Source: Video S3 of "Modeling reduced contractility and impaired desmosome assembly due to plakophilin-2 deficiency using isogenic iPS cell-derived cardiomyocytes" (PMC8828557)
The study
The authors made induced pluripotent stem cells from a patient with arrhythmogenic cardiomyopathy who carries a heterozygous frameshift mutation in PKP2 (plakophilin-2, a desmosome protein). By genome editing they obtained lines on the same genetic background with two, one or no working copies of PKP2, and turned them into beating heart muscle cells (cardiomyocytes) grown as a monolayer.

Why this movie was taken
It follows the Hetero line, with one normal and one mutant PKP2 copy, as a contracting sheet. Bright-field images, no fluorescent marker; grey levels do not report any protein. A single panel shows fixed positions at specific coordinates at days 14, 18 and 28 after the start of differentiation. Medium containing serum was given from day 14, so non-cardiomyocytes can also grow. The cells were not replated. Frame interval not stated; no clock or scale bar is visible in the frames shown.

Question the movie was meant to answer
What do the structure and beating of this monolayer look like at each of these days, and does either change?

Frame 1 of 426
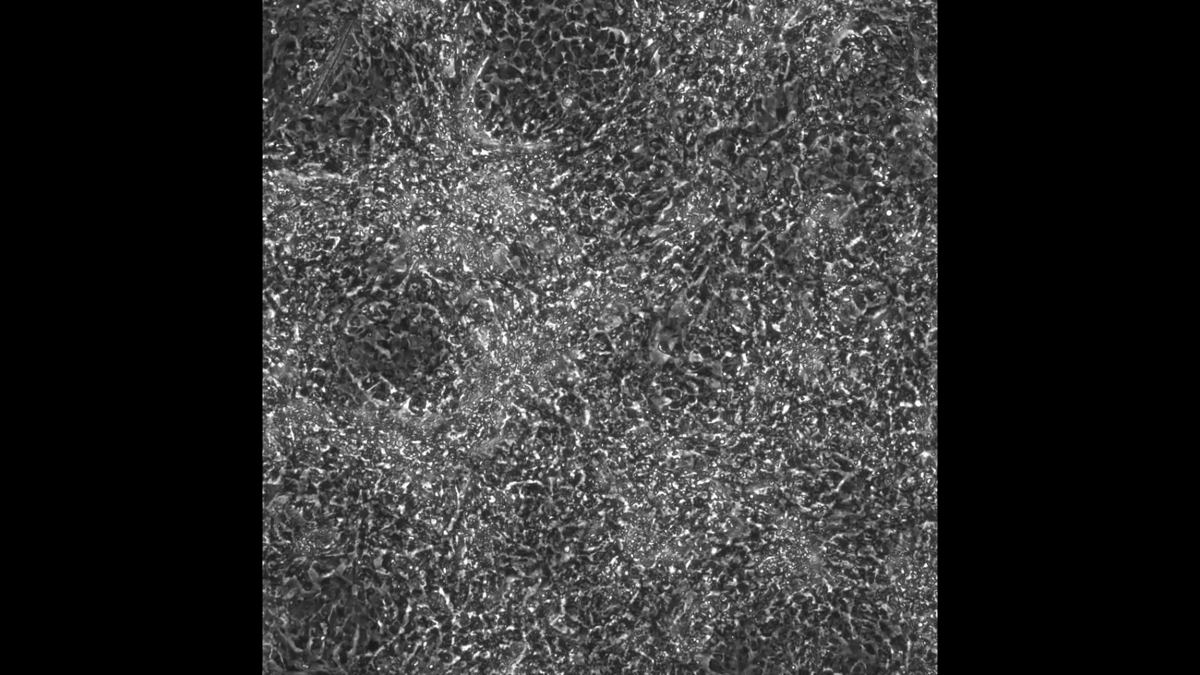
The system is a sheet of patient-derived cardiomyocytes that must pull on one another with every beat without coming apart. In heart muscle generally, an action potential passes from cell to cell through gap junctions, calcium rises and the sarcomeres shorten. Adherens junctions and desmosomes carry the resulting force across the cell borders. In the desmosome, plakophilin-2 helps connect the cadherins that bind the neighbouring cell to desmoplakin, and so to the desmin filaments. These cells have one working PKP2 copy, so they probably make less of it. The experiment asks whether their junctions hold through two weeks of beating without replating, while serum also lets non-cardiomyocytes grow.

Here, presumably at day 14, the cells form a confluent, continuous sheet with no obvious tear or bare area. The sheet is uneven: crowded, granular regions, probably thicker or piled up, surround patches where cells lie flatter and their polygonal outlines can be made out. Curved fibrous bands edge some of these patches, perhaps aligned cells or matrix under tension, though stromal cells could look the same. Bright-field contrast cannot identify cell types or show desmosomes, and a single frame cannot show whether the sheet is beating or in step.

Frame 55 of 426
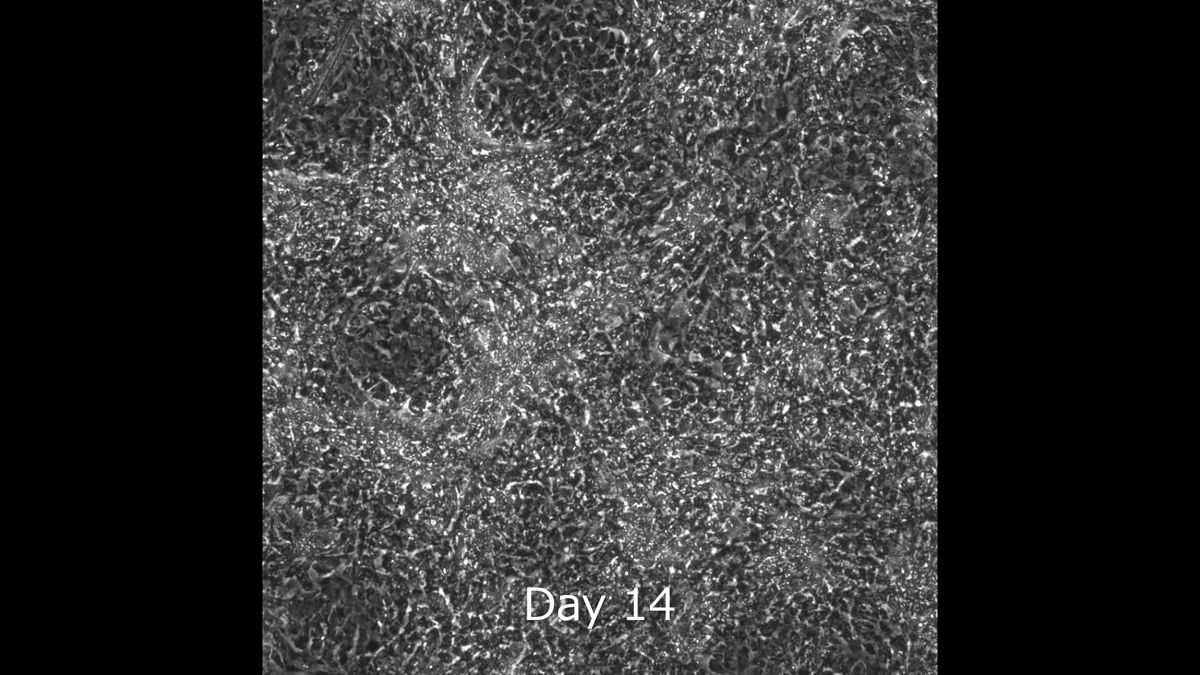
The sheet is beating at day 14, a date the on-screen label now confirms. Three times in this stretch the crowded granular cells are drawn together and then recoil to the same places, about once every 16 frames. Shortening peaks near frames 15, 31 and 47, and frame 55 falls in the rest after the third. Each contraction takes about five frames and the recoil somewhat longer, as expected when sarcomeres pull quickly and calcium is then cleared more slowly. The travel is small, at most a few per cent of a cell's width, so firm attachment to the dish or weak force probably limits it.

The work is uneven. The crowded cells between and beside the flat polygonal patches pull toward one another, while the patches themselves move only about a tenth as far. The flat cells may be stromal, poorly contractile or simply well anchored; bright-field cannot say which.

No gap opens and no cell slides past another over three beats. One working PKP2 copy, with whatever other junctions are present, is therefore compatible with cohesion under this weak load.

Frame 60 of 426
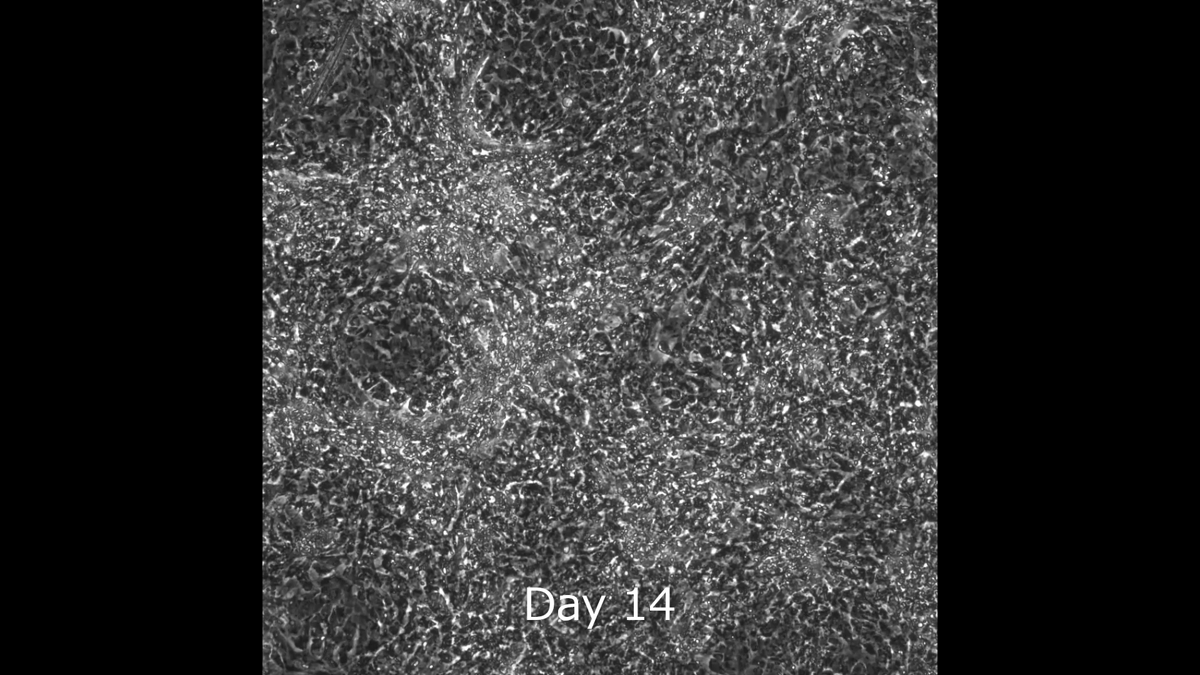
The sheet contracts over these five frames. The crowded granular cells around the rounded, flatter patch leave their resting places and are drawn toward local centres in the tissue between the flat patches. By frame 60 they have covered most of their stroke. The flat patches and the fibrous bands along their rims barely move, so the pull comes from the crowded cells and fades across the patch borders.

Many separate regions move within the same few frames. That fits an excitation passing quickly through gap junctions and triggering calcium release and sarcomere shortening almost together, though the movie shows only the shortening. The displacement is small, so the cells pull against a dish that gives little.

The borders carry load during this stroke and stay closed. That is a real if gentle test of junctions made with one working PKP2 copy.

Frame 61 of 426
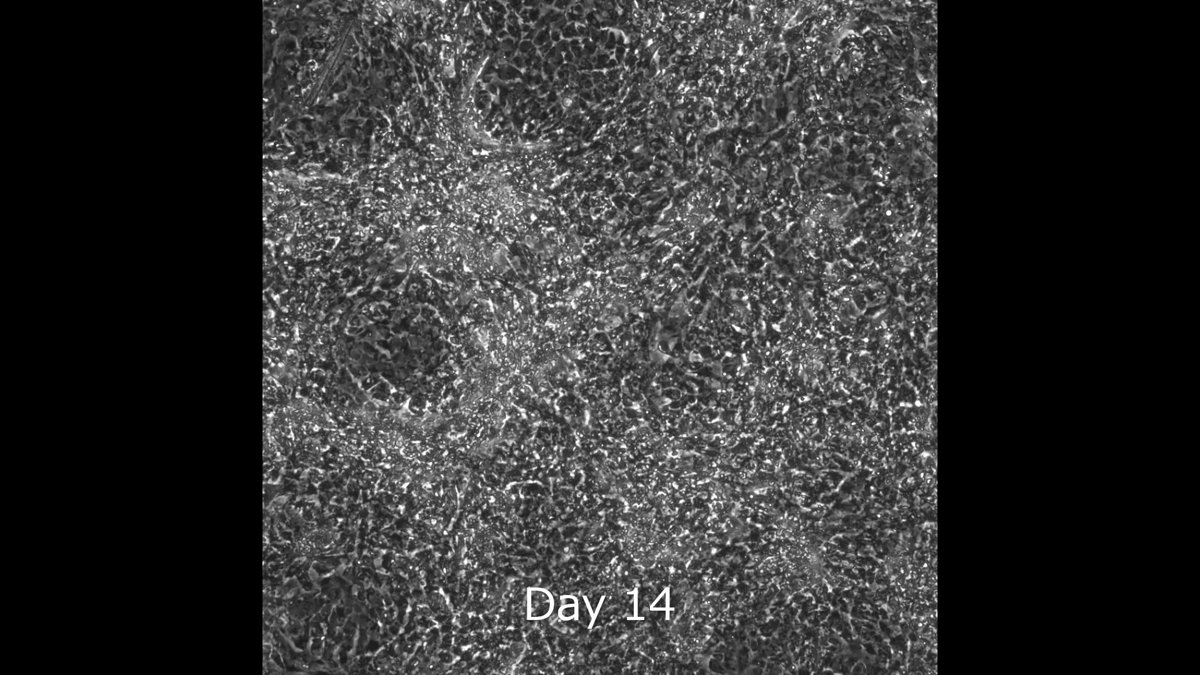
The sheet reaches the end of its contraction in this step; it is finishing a beat and not starting one. The crowded cells move the last small part of their stroke toward the same local centres, slowing as they arrive. The flat polygonal patches and fibrous bands remain almost still.

Slowing here is what a shortening sheet should do: sarcomere force comes into balance with the stretch of neighbouring cells, the matrix and the attachments to the dish. The broad change in fine texture in this one step is partly a video-compression refresh, so it should not be read as extra force. No border parts at the moment of greatest shortening.

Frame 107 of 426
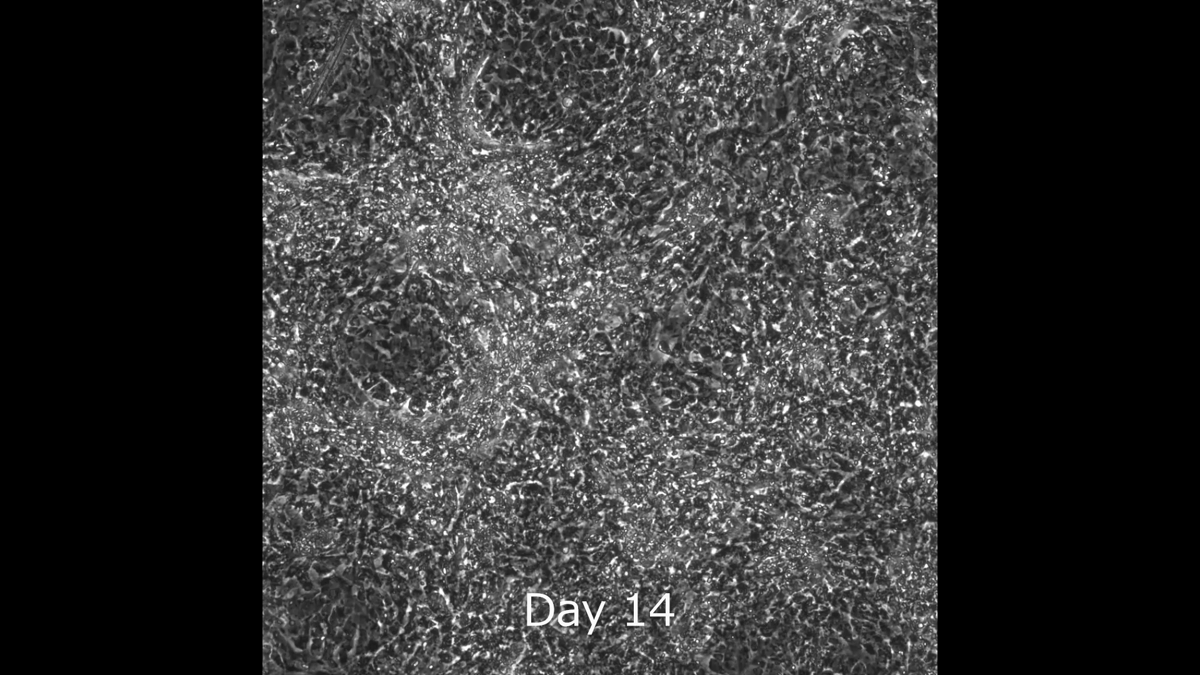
The sheet relaxes from the contraction it held at frame 61, beats twice more and is just beginning another contraction at frame 107. Shortening peaks near frames 78 and 95, so the interval is still about 16 frames and the excursion is nearly the same each time. Steady timing and strength suggest that one pacing source drives the crowded cells, with no skipped or early beat in this stretch.

Between beats the elongated outlines, bright rounded bodies and the large flattened cell at the edge of the crowded region return to the same positions. The load is therefore carried elastically by junctions, matrix and dish attachment. No creep or gap builds up, which fits cohesion with one working PKP2 copy, though the pull is weak. The label begins to slide away over an unchanged field of cells.

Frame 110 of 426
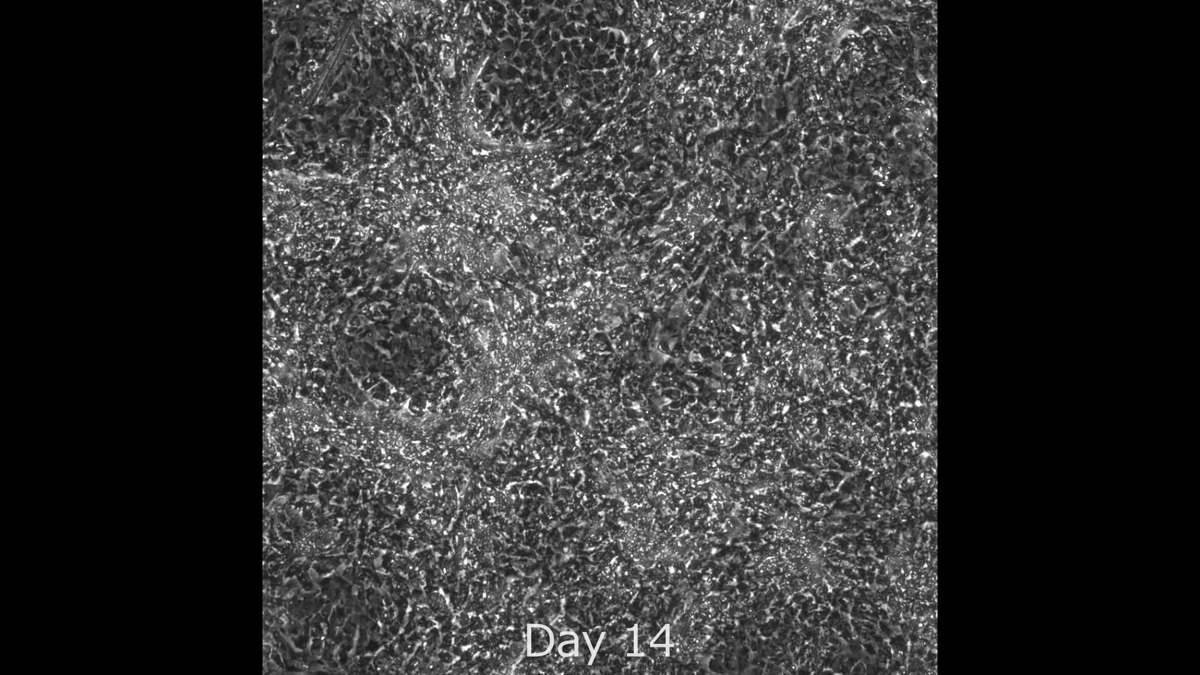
The sheet carries out most of a contraction in these three steps. The crowded granular cells are pulled toward local centres in the tissue between the flat patches, covering nearly nine tenths of their stroke by frame 110. The polygonal patches, the fibrous bands and the ring-like outlines beside the large flattened cell shift far less.

Three frames are enough for this because shortening is the fast part of the beat: once calcium rises, the sarcomeres pull against attachments that allow only a small movement. The stroke follows the same directions as the earlier ones, so the same cells are doing the work. The borders stay closed while they carry it.

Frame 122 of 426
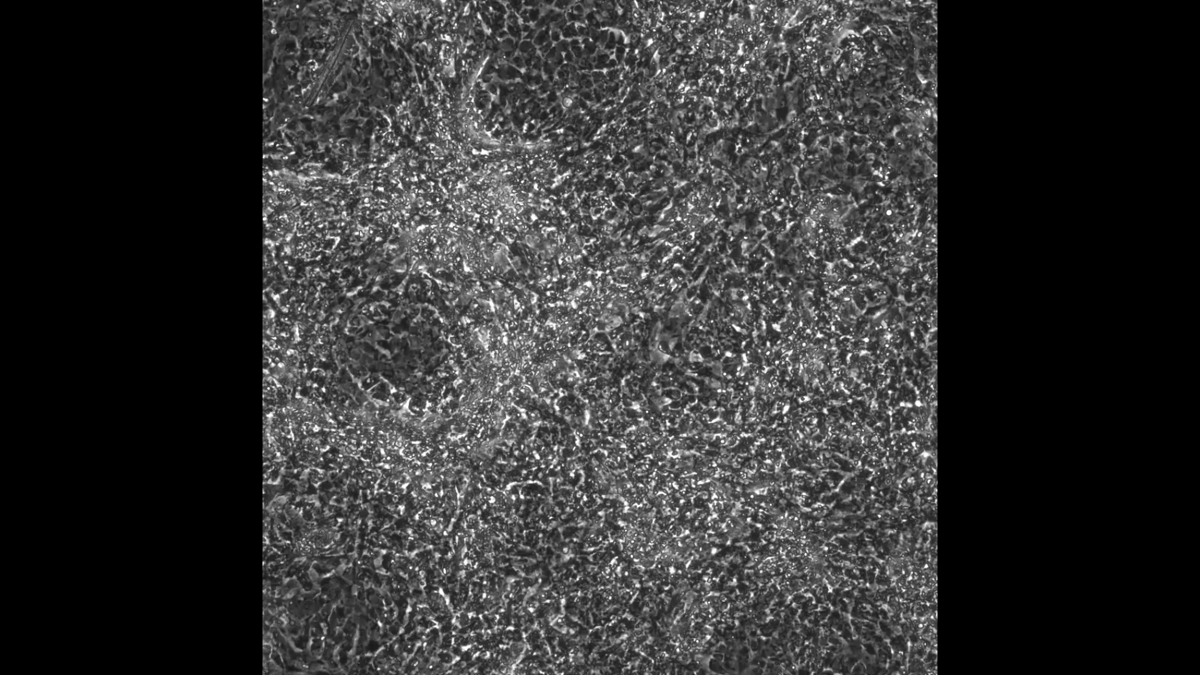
The sheet completes its contraction by about frame 112, relaxes to rest by about frame 120 and begins to move again at the end of this stretch. During the recoil the crowded granular cells move out along the same paths by which they were drawn in. The large flattened cell, the ring-like outlines and the fibrous bands are left where they were.

Relaxation takes about eight frames, longer than the shortening, as expected when calcium must be pumped away and bridges between filaments must detach before stretched neighbours and matrix can pull the cells back. The near-exact reversal shows that no border slipped during this beat.

The day label has gone, but the cell landmarks are unchanged, so this is still the day 14 field. It closes a regular series of small beats in an intact sheet with one working PKP2 copy.

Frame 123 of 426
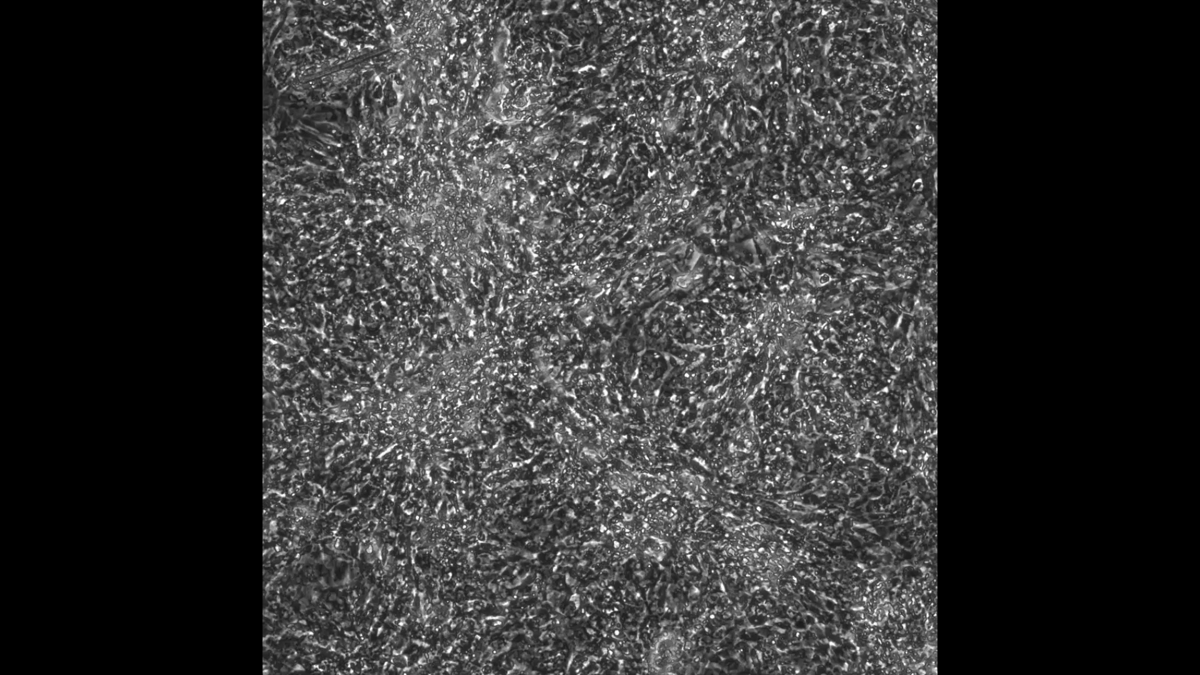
The sheet has probably been remodelled over several days rather than moved by a beat: nearly every cell landmark changes in one step, as expected if the movie jumps from day 14 to day 18. No label confirms the day yet. A needle-like feature near the upper left corner supports the same position: it is about as long as before but has turned by roughly 40 degrees, so the tissue around it may have rotated.

Crowded granular cells now occupy most of the flat polygonal patches. The rounded patch is gone, and the larger polygonal patch nearer the needle is filled too, with a small curved, ring-like structure close to where its fibrous rim ran. More cells look elongated and run in streaks, especially beside the upper left edge and across the centre.

Cardiomyocytes pulling on one another and on their matrix could draw the patches closed and align their neighbours. Serum-fed stromal cells could also multiply and fill them; bright-field cannot separate these. The sheet remains confluent with no tear, so one working PKP2 copy is still compatible with cohesion. One frame of this field says nothing about beating.

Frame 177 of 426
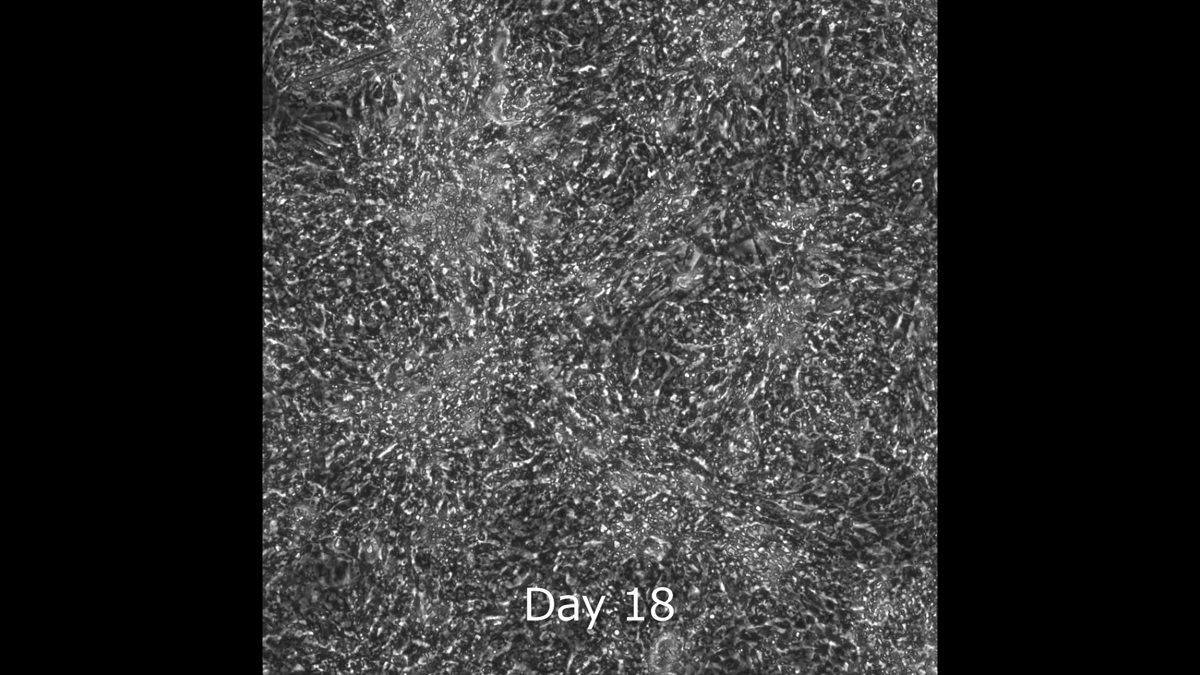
The day 18 sheet beats with long, full contractions; the label confirms the day, so the abrupt change in the last note separates two culture days. From relaxation at the start, the cells come to rest near frame 132, contract around frame 139, relax, and contract again around frame 167. At frame 177 they are still mostly shortened. Each stroke takes about six frames, is held for about ten and recoils more slowly.

The crowded granular region below the small curved structure pulls hardest: neighbours are drawn in from all sides and its area shrinks by up to about 5 per cent. A typical cell moves about twice as far as at day 14, and the interval between beats is longer, about 28 frames against 16 if the frame rate is unchanged. Maturing sarcomeres and better alignment could strengthen the pull, and slower pacing could lengthen each contraction by prolonging the calcium signal; the movie measures neither.

Streaks, branched cells and granular regions all return to their places after the first beat. With one working PKP2 copy the borders now hold under a clearly visible pull.

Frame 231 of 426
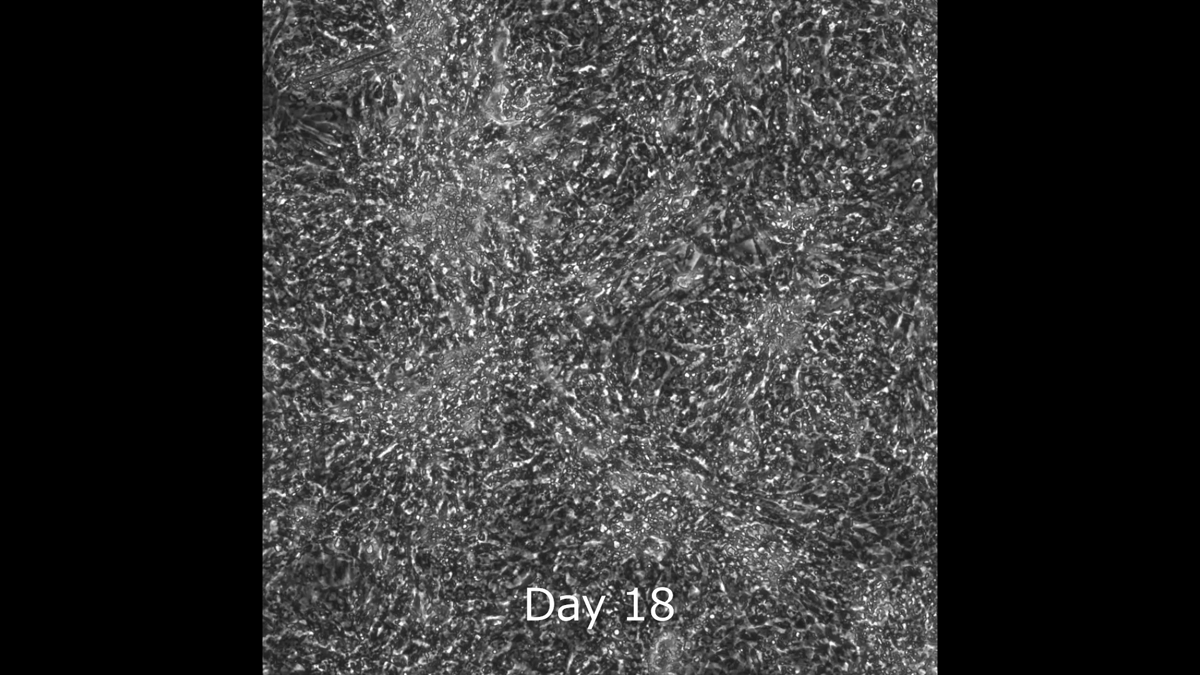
The day 18 sheet beats twice more in this stretch. It relaxes from the contraction held at frame 177, contracts around frame 196, relaxes again and contracts around frame 225. Frame 231 therefore shows the same arrangement as frame 177 because both fall in the shortened part of a beat, not because the cells stayed still.

The interval is 29 frames for both beats and the excursion repeats almost exactly, so pacing is regular here. The bright cell bodies below the small curved structure are drawn toward the same centre each time, and the streaks of elongated cells beside it are pulled along. Each contraction is again held before the cells let go.

The tissue returns to nearly the same resting place between beats. Junctions, matrix and dish attachment together restore it without lasting slippage, which is better evidence of cohesion with one working PKP2 copy than an unloaded sheet would give.

